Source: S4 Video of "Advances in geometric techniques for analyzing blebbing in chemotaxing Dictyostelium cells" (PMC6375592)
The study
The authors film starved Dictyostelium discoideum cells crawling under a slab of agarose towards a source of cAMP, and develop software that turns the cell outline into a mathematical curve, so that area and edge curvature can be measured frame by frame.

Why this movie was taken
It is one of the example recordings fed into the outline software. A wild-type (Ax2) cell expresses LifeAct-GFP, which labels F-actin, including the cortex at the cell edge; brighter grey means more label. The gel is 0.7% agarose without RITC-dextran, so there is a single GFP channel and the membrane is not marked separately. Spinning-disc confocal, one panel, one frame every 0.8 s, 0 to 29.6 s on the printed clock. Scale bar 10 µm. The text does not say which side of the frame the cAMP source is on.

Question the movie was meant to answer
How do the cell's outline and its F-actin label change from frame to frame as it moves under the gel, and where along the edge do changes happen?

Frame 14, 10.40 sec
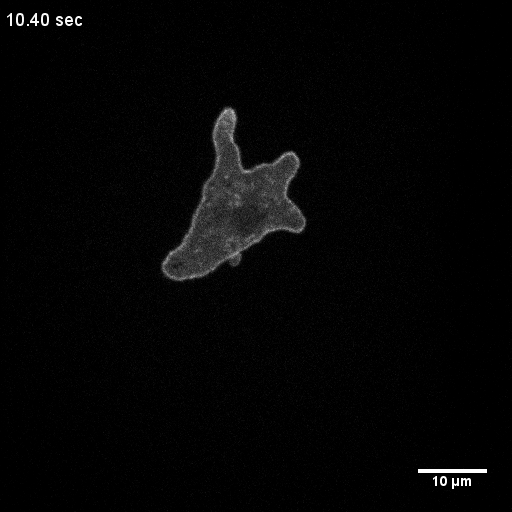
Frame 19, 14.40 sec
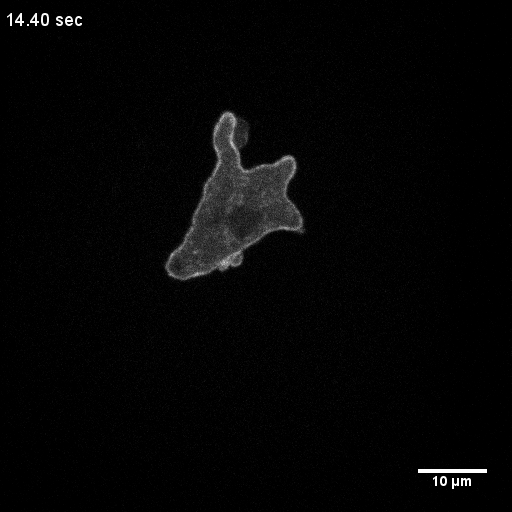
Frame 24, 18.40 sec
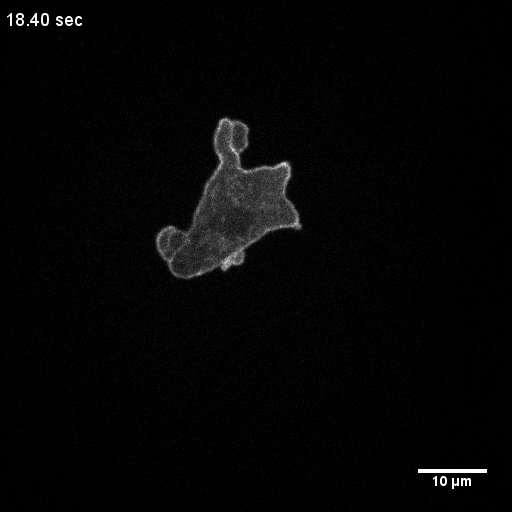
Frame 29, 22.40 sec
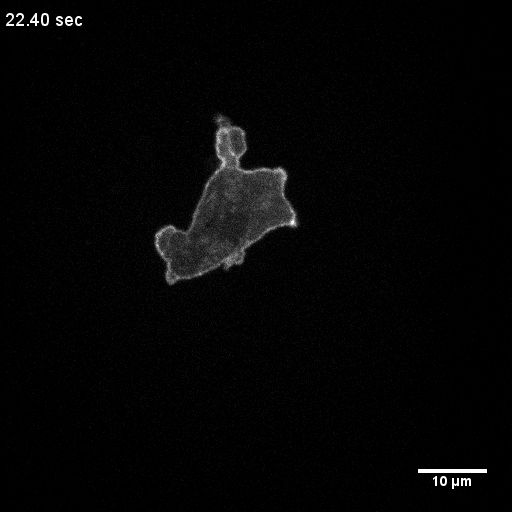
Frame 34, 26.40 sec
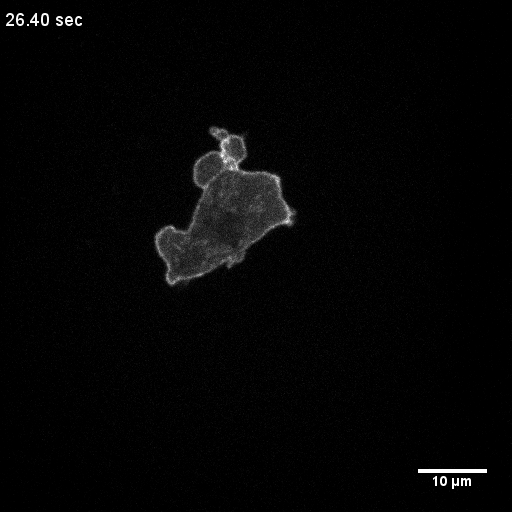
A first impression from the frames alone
Two-step rear bleb in which the young, thin cortex is left behind but clears later than the mature flank cortex. Seen: at 16.8 s a first bulge already has a thin rim and a dimmer pocket lies beyond it. The pocket gains its own rim by 17.6–18.4 s. The original flank line is nearly gone by about 20 s, yet the first bulge's arc still crosses the bleb at 22.4 s, although both were abandoned within about a frame or two of each other. Inference: a cortex less than about 1.6 s old was too weakly linked to hold the membrane, but was disassembled more slowly than older cortex. Disassembly may need factors (cofilin, coronin, or myosin tension) that a newly nucleated network has not yet recruited. A simple thickness argument predicts the reverse order.

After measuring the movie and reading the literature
Two abandoned actin layers fade at different speeds
In one crawling amoeba whose surface ballooned out twice within about a second, the thin actin layer formed after the first bulge was left behind and faded more slowly than the older layer beneath it, but other bulges fade at widely varying speeds and three young layers are too few to tie this to age.

What could not be tested comes first: one LifeAct channel in one plane cannot show whether the inner arc had lost its membrane, or why two scars fade at different rates. The measured claim rests on one bleb in one cell.

A Dictyostelium bleb forms when membrane lifts off the actin cortex. The old cortex stays behind as a scar and dissolves while a new one assembles. The first reader saw two scars in one rear bleb and argued that the younger cleared more slowly because it was young.

The event is real. At 16.0 s a haze appears outside the flank; at 16.8 s a first bulge has its own rim and a half-filled pocket lies beyond it; by 18.4 s the pocket has a bright rim. The first rim was about a second old when left. The part of it still on the outline strengthens from 56 to about 80-100 grey levels, while the internal arc fades from 86 to 51-57. That favours a cortex that lost its membrane over an overlapping bleb, without proving it.

The order of clearing holds in this bleb. Above local cytosol, two parts of the old flank halve in 2.5 and 1.3 s, the arc in 4.6 s; the contrast is clear for the lower flank, borderline for the upper, and survives moving the lines. Random lines set the noise level.

Does age explain it? For: the younger outer scar is slower in 2 of 2 pairs that can be scored; in S3 a 4 s-old rim halves in 5.8 s against 3.2 s for the older flank. Against: a third young rim, about 6 s old, halves in 2.1-2.6 s, and seven other scars, six of older cortex, halve in 2.9-7.3 s, a range that contains the arc. It is the main flank that is unusually fast. These comparisons mix cells and places, and the old scars' ages are unknown, so age is neither supported nor excluded.

The simplest reading is stepwise detachment leaving two ordinary scars with different local clearing rates. Myosin builds up in scars before they vanish (39 blebs) and could set the rate. Continued assembly on the new arc is also possible, since its excess is flat for three frames.

The source paper describes single scars and one-second cortex formation; Fig 7 uses another bleb of this cell. Several other figures and the appendix stayed unopened. No paper found compares stacked scars by age, but the search covered open titles and abstracts only. What is left as new is the paired decay in one bleb, a weak hint worth testing on many stacked blebs.

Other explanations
1. Young cortex lacks disassembly factors or myosin tension (first reader), about 0.15. For: order in 2 of 2 scorable pairs. Against: 1 of 3 young rims clears fast; the young arc is no slower than old scars elsewhere. Not tested: no markers.
2. Net assembly persists on the new arc, delaying its net loss, about 0.17. For: excess flat for the first three frames; the next rim nearby goes from 14 to 120 in 1.6 s. Against: the later decline also looks slow. LifeAct cannot separate assembly from loss.
3. The arc is the rim of an overlapping bleb at another height, still on membrane, about 0.15. For: one plane, no membrane dye; pocket 2's base includes freshly exposed flank, so it may be a neighbour spreading over bulge 1. Against: the same-age part of bulge 1's rim that stays on the outline rises from 56 to about 80-100 while the arc falls from 86 to 51-57, and the arc then disappears. Not excluded.
4. Spill from the bright new rim or line placement, <0.03: the rim is 11 px (1.6 µm) away, the subtraction works against the arc beside a decaying shoulder, and order holds in 60/60 jitters.

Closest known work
Nearest opened: PMC9037949 (passages). Same: Dictyostelium under 0.7% agarose; F-actin and myosin in the old cortex followed over time in 39 blebs of 19 cells; myosin accumulates before complete scar degradation. Differs: averages over single scars; no stacked scars or cortex age in the passages read. Left as new: side-by-side decay of two scars of different age in one bleb (1 event, plus 1 comparable pair in S3).
PMC5532237 (passages): scar left intact by a bleb and degraded as a new cortex forms; no stacked comparison found.
PMC6375592 (source): as above.
PMC12699424 (abstract-length text only): old cortex completely degraded; no age comparison.
PMC5800805 (keyword read): nothing relevant returned.
PMC13064307, PMC4443854, PMC10638096 (not opened, abstracts): coronin/cofilin turnover; motivate the age idea, do not test it.
From memory, not verified: Zatulovskiy et al. 2014 and Yoshida & Soldati 2006 on actin arcs left by blebs; circus movements and Entamoeba repeated detachment.

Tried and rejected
Rejected: saturation, repeated frames, background drift; neighbouring-rim spill and line placement. One upper-flank line set in a check was off the scar (excess 3-10); that fit is discarded for checks. A check stopped part-way on an indexing error and a check replaced it. Frame differences in a check wrapped in 8-bit arithmetic and were redone in a check. Starting brightness as predictor of scar lifetime: no significant correlation, n 10. Inner partner of the third stacked case could not be scored, crowded by vesicles. Withdrawn after checking: the firmer verdict that an age effect is refuted; the data are too few for that.

